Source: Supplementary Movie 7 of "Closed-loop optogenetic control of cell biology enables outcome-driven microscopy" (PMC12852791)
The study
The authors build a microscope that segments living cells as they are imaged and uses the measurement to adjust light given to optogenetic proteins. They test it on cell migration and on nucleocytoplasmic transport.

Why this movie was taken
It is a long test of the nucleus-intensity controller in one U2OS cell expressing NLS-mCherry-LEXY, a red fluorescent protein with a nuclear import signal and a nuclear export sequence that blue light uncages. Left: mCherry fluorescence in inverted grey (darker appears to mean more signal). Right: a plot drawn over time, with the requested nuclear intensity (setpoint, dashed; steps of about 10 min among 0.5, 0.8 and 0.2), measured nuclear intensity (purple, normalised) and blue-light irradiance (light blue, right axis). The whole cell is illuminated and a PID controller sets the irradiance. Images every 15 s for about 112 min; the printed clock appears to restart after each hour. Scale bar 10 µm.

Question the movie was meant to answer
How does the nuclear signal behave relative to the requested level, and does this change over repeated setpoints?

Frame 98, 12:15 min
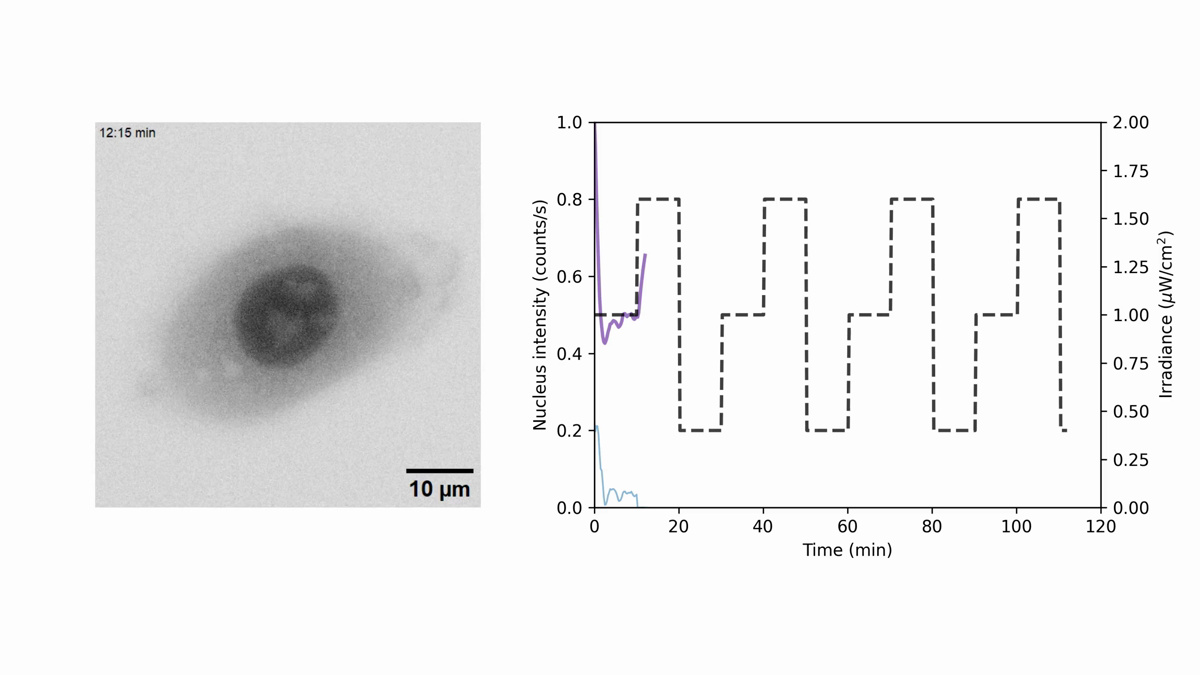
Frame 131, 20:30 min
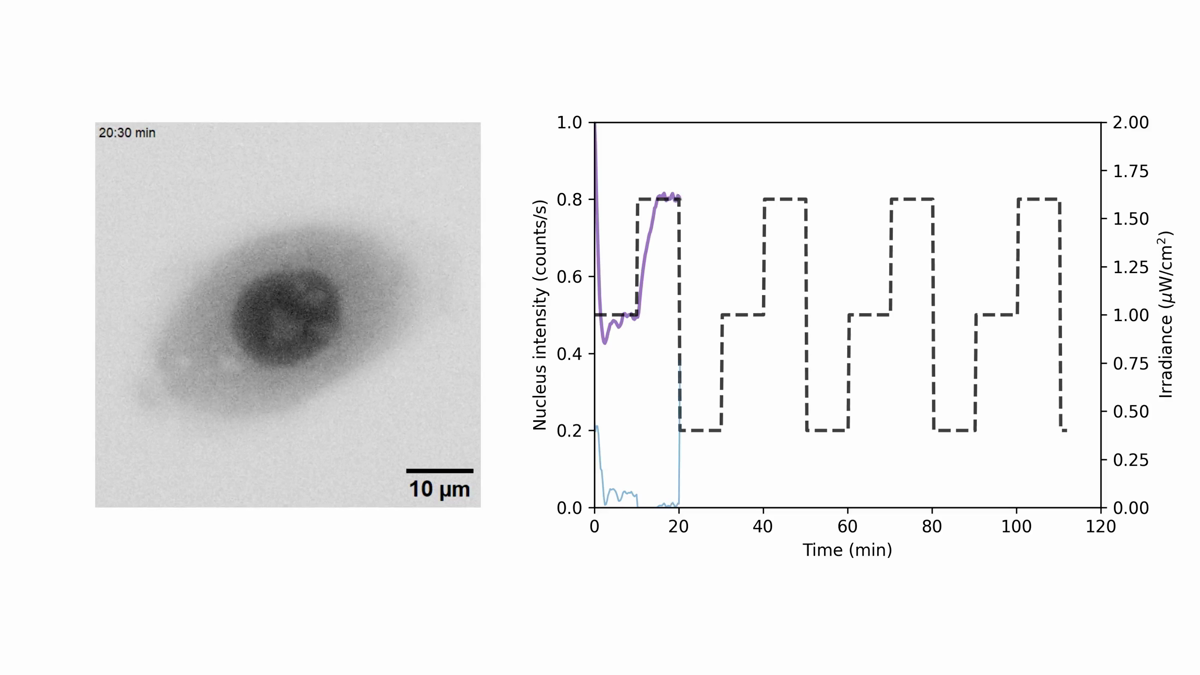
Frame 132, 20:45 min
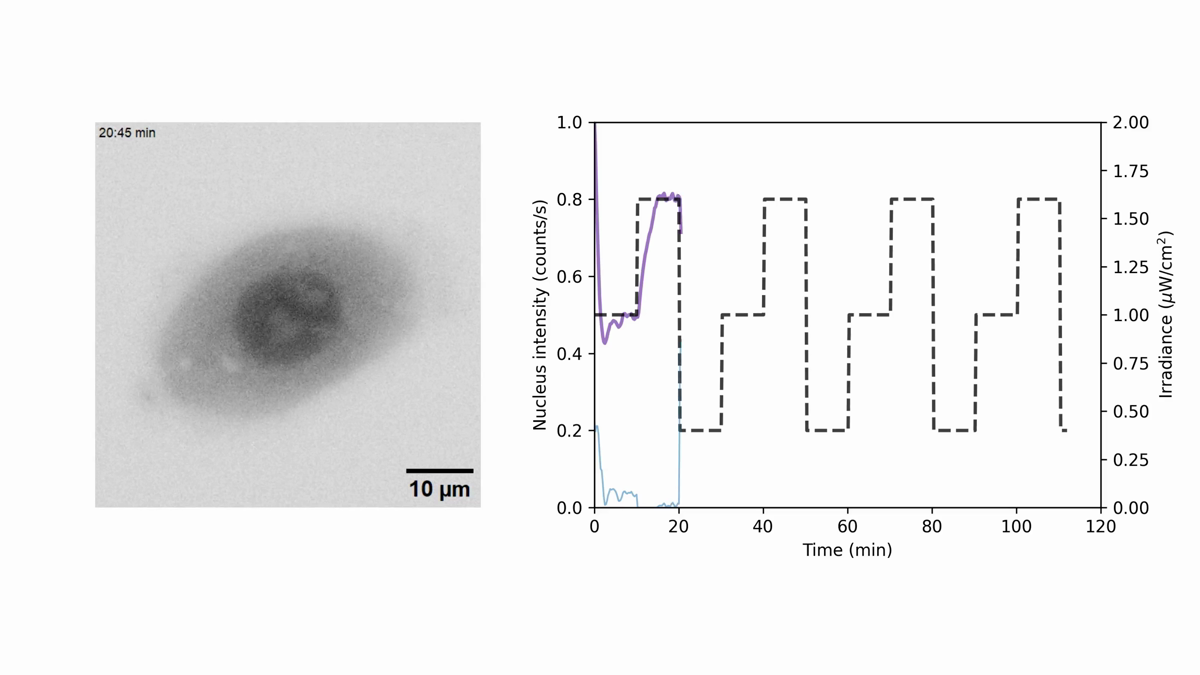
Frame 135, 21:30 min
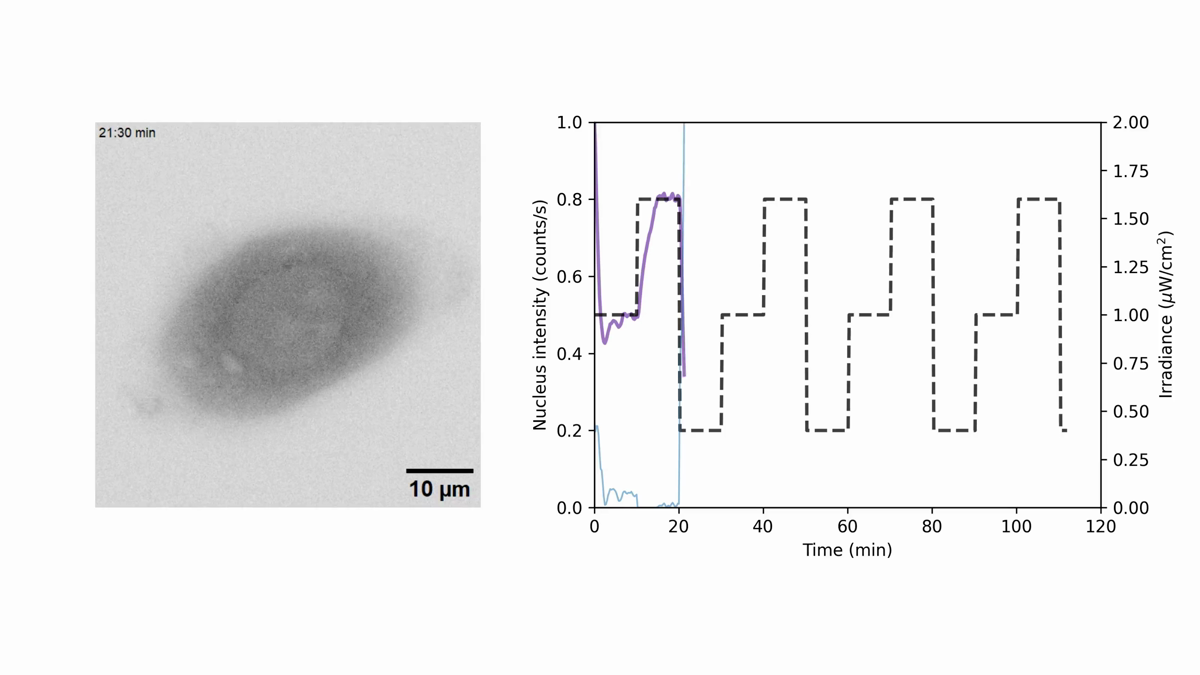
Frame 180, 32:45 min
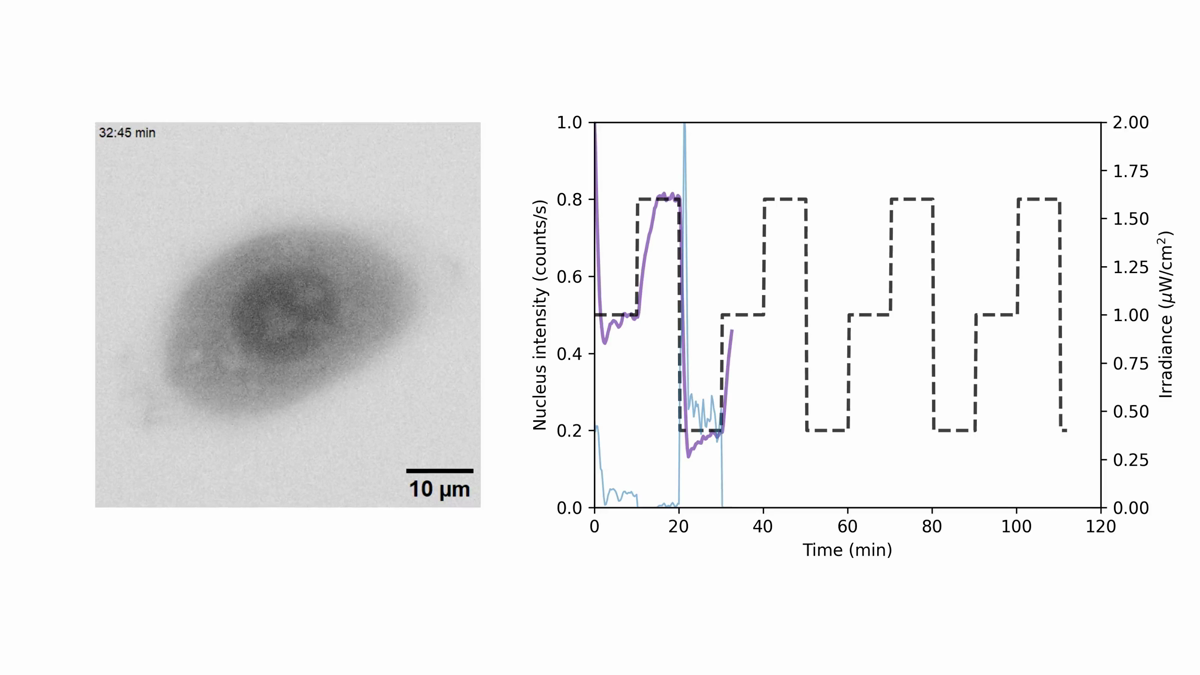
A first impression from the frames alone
A few percent loss of fluorescent pool may be amplified into a more than 50% longer refill, while export stays fast. Seen: climbs to 0.8 take about 5, 5.5, 6 and 7.75 min, total cell signal falls about 6%, and the cytoplasm left at 0.8 fades about 14%, while export steps stay similar. Inference: the request is an absolute brightness and import has no actuator. With simple exponential filling, a 0.5 min delay and an initial dark ceiling of 1.0, the first and fourth climb times imply that the ceiling fell to about 0.89. Because plotted zero still contains about a quarter of the starting signal, that is roughly an 8 to 9% loss of nuclear brightness, close to the independently seen pool loss. Small bleaching can therefore explain the drift without import fatigue, and it predicts a sudden failure mode: once the ceiling drops below 0.8, no light command can meet the request. The level at which nucleus and cytoplasm match also seems to drift down, from about 0.35 to 0.3 or less, as a smaller pool would predict.

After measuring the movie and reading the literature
Slower nuclear refills as a cell dims
In one cell, each of four refills of the nucleus to the same requested brightness took longer (about 5 to 7.8 minutes) while the cell lost about 5% of its red signal; that loss can account for the first three refills, but the last and slowest one coincided with a change in the apparent size of the nucleus and is not explained by the loss alone.

This is one cell and four refills. Nothing in the movie changes imaging exposure or the request, so causation is untested, and one measurement cuts against the simple account: correcting nuclear brightness for projected nuclear area removes the slowing after climb 2, or all of it with a second, biased area measure.

The cell carries a red protein that leaves the nucleus under blue light and returns in the dark. The controller can speed export by adding light; for import it can only wait. The reader proposed that a few percent loss of the fluorescent pool makes those waits much longer.

The observation stands. The plotted trace reaches 0.80 after 5.0, 5.6, 6.3 and 7.8 min and the images agree; export does not slow beyond about a frame. Whole-cell signal falls to 0.947 by climb 4. Plotted zero holds a quarter of the starting signal.

The nucleus-to-cytoplasm ratio is informative because uniform bleaching cancels in it. From 2.8 to 3.8 it takes 3.0, 3.0, 3.0 and 3.25 min, but to 4.1 it takes 4.0, 4.25, 4.25 and 5.0 min. At the same displayed 0.8 the ratio rises from 4.06 to 4.43. So in 3 of 4 climbs redistribution is as fast as before but has further to go. Without area correction, falling ceilings fit better than falling rates, and over climbs 1-3 the ceiling falls by about the pool loss, although the bootstrap ranges overlap.

Climb 4 supplies most of the headline figure and does not fit. The pool falls only about 0.9% between climbs 3 and 4, and a single rate with pool-set ceilings fits all four climbs poorly. The trace kinks near 103 min as nuclear area grows 2-6%. Edge sharpness does not fall, so flattening or tilting is more likely than defocus (inference). The cytoplasm alone also empties more slowly each cycle, so geometry is unlikely to be everything. A small late fall in import rate is not excluded.

Bleaching is inferred: the signal loss decelerates, and lamp drift or turnover could contribute. Sudden failure at 0.8 is untested. Movies 6 and 8 cannot test repetition.

The paper plots the trace, reports control "without deviation in error over time", and told a reviewer that normalisation should prevent significant effects of bleaching. Plateaus support them; refill times qualify it in this cell. The original LEXY study corrected bleaching afterwards. This is an ordinary mechanism with a practical warning, not new transport biology.

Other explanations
1. Nuclear shape, tilt or focus change as the main cause. For: climb-4 kink coincides with area growth, and area correction removes slowing after climb 2 or all of it; the nucleus/ring match level falls more than the pool. Edge sharpness at 0.8 does not fall (0.0511, 0.0543, 0.0538, 0.0562), against simple defocus. Against: edge area is contrast-biased early in climb 1; the cytoplasm-only clock, independent of nuclear area, also slows in 4 of 4 climbs (84% of own hold at 4.01, 4.73, 5.13, 5.97 min). About 20% as main cause.
2. Falling import rate. For: pool-tied rate falls 12-20% in climb 4; 0.2-to-0.5 climbs lengthen on the trace (3.03, 3.35, 3.57 min) and, less, in images (2.89, 3.12, 3.27); ratio is late-slow in climb 4. Against: ratio course flat in climbs 1-3. About 10-15% as main cause; a small part in climb 4 is not excluded.
3. Lamp drift, turnover or focus drift instead of bleaching as the source of signal loss. It would give a similar apparent ceiling. The decline decelerates, unlike a constant loss per exposure. Not separable here; perhaps 40% that one contributes substantially.
4. Blue light during climbs. Plotted irradiance lies on the axis through most of each climb. Under 5%.
5. Digitisation or repeated-frame artefact. Trace and image agree; no repeated frames in the recording. Under 3%.

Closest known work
Nearest, opened at passages: PMC4748110 (original LEXY paper). Same: NLS-mCherry-LEXY, repeated export and dark recovery, recovery in about 15 min, no significant loss of performance. Differs: fluorescence was bleach-corrected afterwards, and there was no live loop with a fixed request. Left as new: measured slowing of refill in a closed loop, beside measured pool loss, in 1 cell.
PMC12852791 (opened): the source; plots the trace, does not discuss slowing.
PMC8387026 (opened at passages): iLEXY; rapid mCherry bleaching noted as an imaging compromise; no feedback.
PMC7871415, PMC8463601, PMC9213687, PMC12424725 (search openings only, not opened): bleach correction; optogenetic feedback platforms.
Six searches showed no paper on this effect; they cover titles and abstracts of open papers only.

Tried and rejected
- Pool-predicted ceilings with one shared rate for all four climbs: poor fit.
- Ceiling fixed at 1.0 with free rates: worse than free ceilings.
- Free ceiling and free rate together: rates scatter without a trend on the trace (0.244, 0.197, 0.263, 0.262) and fit no better than shared rate; parameters trade off.
- Chroma digitisation gave paired columns; replaced by luminance and image measures.
- Light holding 0.8 as a headroom gauge: at the axis-line detection floor.
- Edge-based integrated nuclear signal: removes all slowing; counted against the pool account, but its climb-1 area is contrast-biased.
- Movie 6 decode failed once for memory and was redone.
- Not run: a direct flux fit (import proportional to cytoplasm, export to nucleus), for lack of calls.

